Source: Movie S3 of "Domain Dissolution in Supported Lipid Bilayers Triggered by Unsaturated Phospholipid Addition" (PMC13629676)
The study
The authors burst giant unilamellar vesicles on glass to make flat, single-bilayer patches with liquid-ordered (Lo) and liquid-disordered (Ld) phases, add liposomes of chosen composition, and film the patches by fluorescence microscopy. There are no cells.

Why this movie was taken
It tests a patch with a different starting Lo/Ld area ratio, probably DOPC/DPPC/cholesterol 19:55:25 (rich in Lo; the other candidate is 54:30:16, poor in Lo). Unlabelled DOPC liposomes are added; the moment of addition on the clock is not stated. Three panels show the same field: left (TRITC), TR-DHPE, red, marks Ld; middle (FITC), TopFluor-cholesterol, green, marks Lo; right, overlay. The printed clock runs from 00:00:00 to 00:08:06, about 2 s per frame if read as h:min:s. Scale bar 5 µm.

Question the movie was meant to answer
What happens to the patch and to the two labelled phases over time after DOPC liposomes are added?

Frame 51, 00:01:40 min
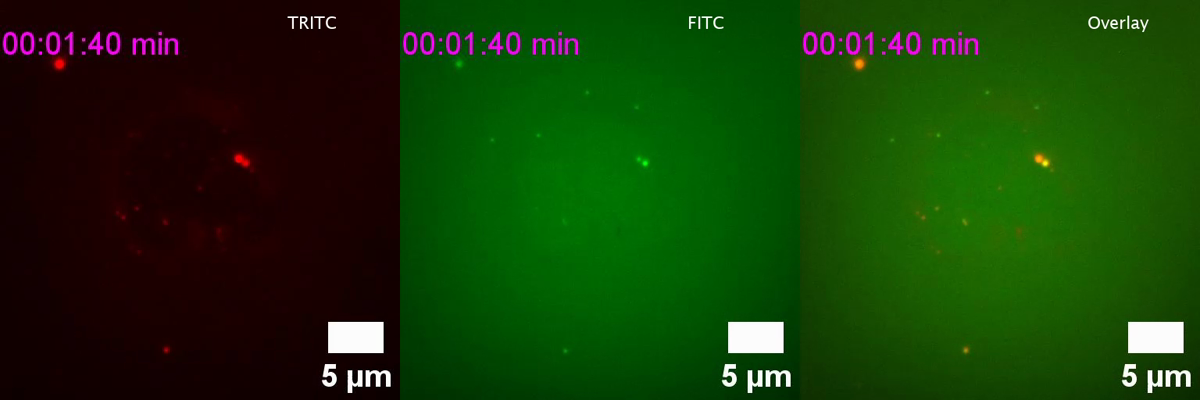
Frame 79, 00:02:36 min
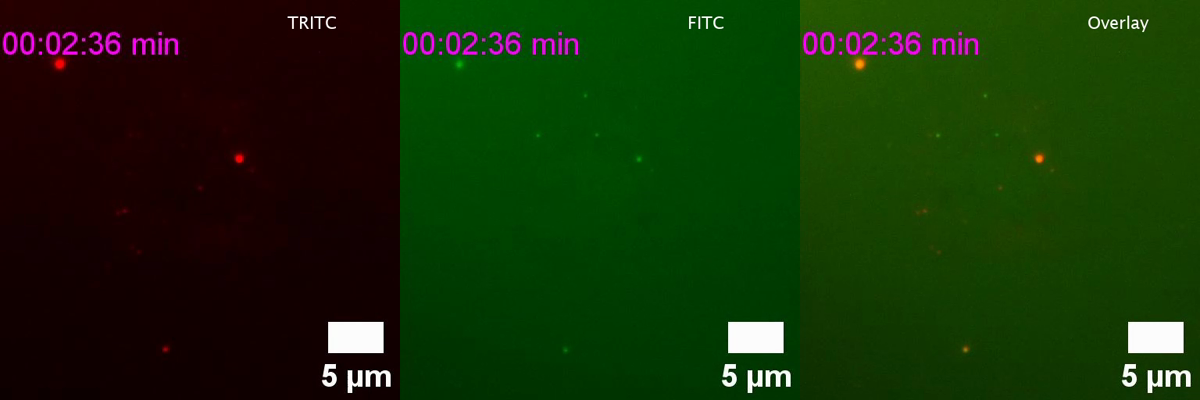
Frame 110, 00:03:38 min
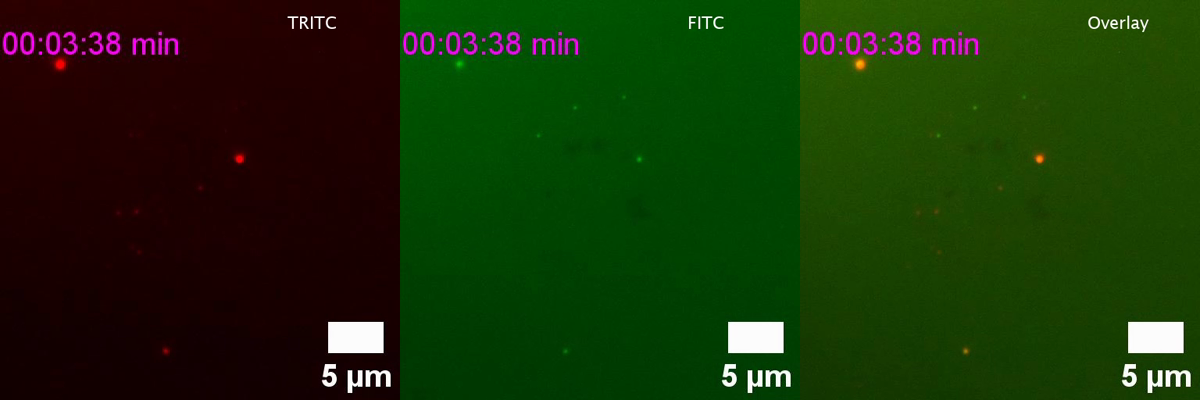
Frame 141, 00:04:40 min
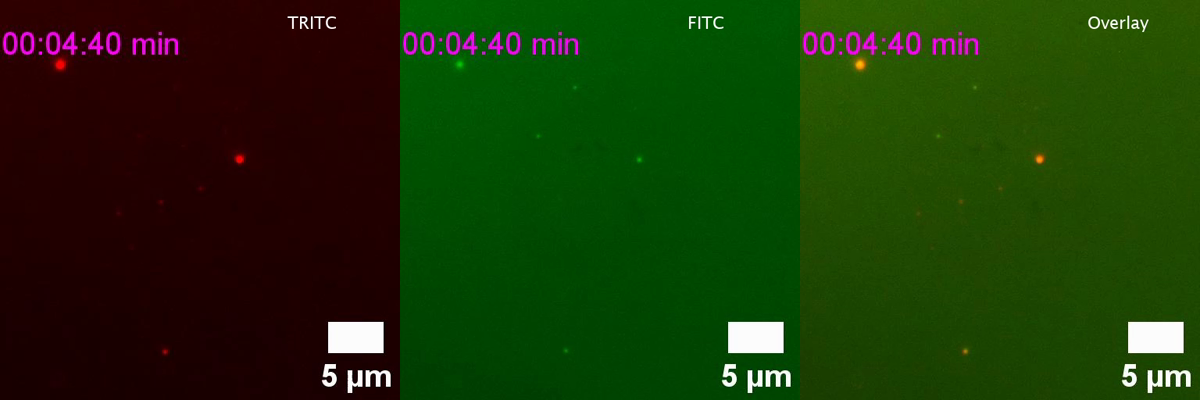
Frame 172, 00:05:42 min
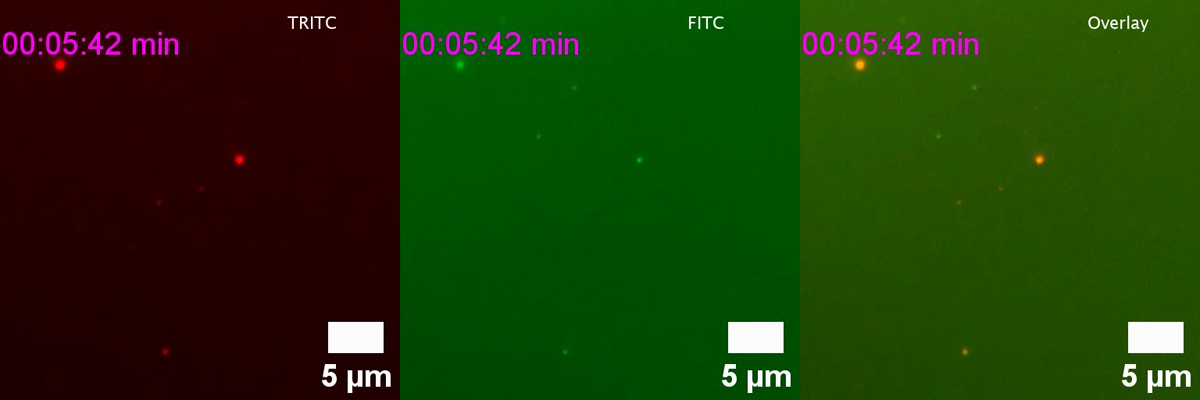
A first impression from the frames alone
Small TopFluor-poor patches emerge in the old Lo core after Lo/Ld contrast has nearly gone, deepen, then dissolve. Seen: after the core's sterol edge is lost, patches about 1–2.5 µm wide and roughly 10% dimmer in TopFluor-cholesterol appear one by one from about 2:24. They are clearest near 3:28–3:42 and gone by about 5:10. They lie inside the old core, show no TR-DHPE enrichment and stay in place. Simple dilution predicts contrast that only decays, whereas this is a new, transient contrast. Established: lipids in a fluid bilayer should refill such areas within seconds, and DPPC without enough cholesterol can form gel at room temperature. Inference: cholesterol may leave the core faster than DPPC, so the path to mixing crosses a gel-containing region (Lo to cholesterol-poor, DPPC-rich clusters to fluid). Alternatives are clusters of nanoscale defects, membrane locally lifted from the glass, or an unlabelled body attached above or below the membrane.

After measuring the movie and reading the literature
Dye-poor spots briefly appear in dissolving membrane domain
In one artificial membrane patch, a few micron-sized spots inside a dissolving cholesterol-rich domain became short of a fluorescent cholesterol for about two minutes and then shrank away; they might be briefly formed stiff, cholesterol-poor membrane, but this was not tested and a similar patch showed none.

What the dark spots are has not been tested, and they are seen in one of the two patches that could show them. That they exist is secure.

A supported bilayer patch rich in liquid-ordered membrane was fed unlabelled DOPC. The authors report simple dissolution of both phases. The first reader noticed spots poor in fluorescent cholesterol arising late inside the former ordered core.

All three measurable spots match their surroundings in green until frame 65, drop to 0.91-0.92 by frame 110 and recover by about frame 160. None of more than 600 displaced copies of each spot is as dark. Dark area rises from nothing at frame 76 to 8.5 um2 at frame 94 and is gone by frame 148, with none outside the old core. The spots are irregular, shift by at most about 0.6 um, and end largely by shrinking.

Two corrections follow. The core was not uniform at onset: 40 um2 was still more than 3% bright at frame 82. And Texas Red, rather than simply flat, is 2-3.5% low when pooled over frames 104-146; but only one of three spots is low in every sub-window, and red is not low at onset. The spots are therefore not ordinary disordered inclusions, which in Movie S1 are 30-50% brighter in red, but firm exclusion of both dyes is not shown.

A sterol-poor, DPPC-rich ordered or gel phase, left while sterol drains away, is the best explanation at about 0.4. Position, irregular outline and loss by shrinking fit. Against it, contrast is shallow, the red deficit is small and uneven, and the spots do not hug the bright remnant. Small gaps in the bilayer, lift-off or an unlabelled body remain possible.

Replication counts against a general rule. Movie S1, with nearly the same DPPC-to-cholesterol ratio, shows no such stage, although artificial 7% spots placed in it were found in 35 of 36 trials. Its patch holds less DPPC overall, which may matter. The other four movies do not test the point.

The source pictures the spots without remark: Figure S4 shows them at 200 s in the same places. Figure S5 shows none. The nearest paper I opened reports irregular dye-free areas, called gel, after cyclodextrin treatment of cell-derived vesicles. What is left as new is their timed birth and loss during dilution. Older phase-diagram work was not accessible. Bleaching recovery inside the spots, AFM, or a run above 41 C would decide.

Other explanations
1. Clusters of sub-resolution gaps or thin coverage as the condensed Lo core dissolves (about 0.25). For: shallow, irregular, heals. Against: fluid bilayer with DOPC in excess should fill gaps in seconds, yet spots deepen for about a minute; red should fall about as much as green, and falls less, though background and red compression are unknown.
2. Local lift-off, or an unlabelled body or vesicle cluster at the membrane (about 0.2). For: unlabelled liposomes are present; needs no phase change. Against: 0.00 um2 outside the core. Epifluorescence is only weakly height-sensitive.
3. Sterol-poor Lo, not gel, with TF-Chol preference reversed (about 0.1). Not separable from gel with these dyes.
4. Ld inclusion as in S1: disfavoured; red there is 1.3-1.5, here 0.96-0.99 at the peak.
5. Pre-existing hole, bleaching, illumination or codec artefact (<0.05): no deficit before frame 65, local, reversible, visible in Figure S4.

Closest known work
Nearest opened: PMC8920551 (passages): in cell-derived vesicles, cyclodextrin mixed the dye but some irregular 'gel' areas remained. Same: irregular dye-poor areas after sterol loss. Differs: cell membranes, cyclodextrin, no birth-and-dissolution time course, no sterol dye. Left as new: timed appearance and loss of TF-Chol-poor spots while an Lo domain is diluted by DOPC.
PMC13629676 (opened): the source; pictures the spots without comment.
PMC3386959 (opened): DOPC/DPPC vesicles with 0-33% cholesterol show two coexisting domain types at 25 C; same lipids, equilibrium only.
PMC10178265 (abstract only): gel domains in DOPC+DPPC supported bilayers; not transient.
PMC10257014 (abstract only): Ld/Lo vesicle fusion filmed live; hemifused intermediates.
PMC1303347, a classic phase-diagram paper recalled from memory, is not in the open collection. Cyclodextrin conversion of Lo/Ld vesicles to solid/liquid is a memory lead not found, so novelty is uncertain.

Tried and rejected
Pre-existing dark spots: rejected, ratio about 1.0 through frame 65. Formation at the edge of the bright remnant: not supported; dark pixels are a median 1.4-2.2 um from it in frames 82-106, random non-bright core pixels 1.0-1.7 um. Strong red exclusion: narrowed after the per-spot test; the '4 SD' from the combined mask overstated its consistency. A first red null was spoiled by bright dots. Hole model from red/green depth: inconclusive. Absence in S1 due to poor sensitivity: rejected for 7% spots, not for 4% ones (that run ended early, after frame 166 and one setting of 174). S4 and S5 blob hits are mostly red-bright inclusions or patch/block edges, not usable as controls. A check returned no output. Searches found no published transient gel on dilution.

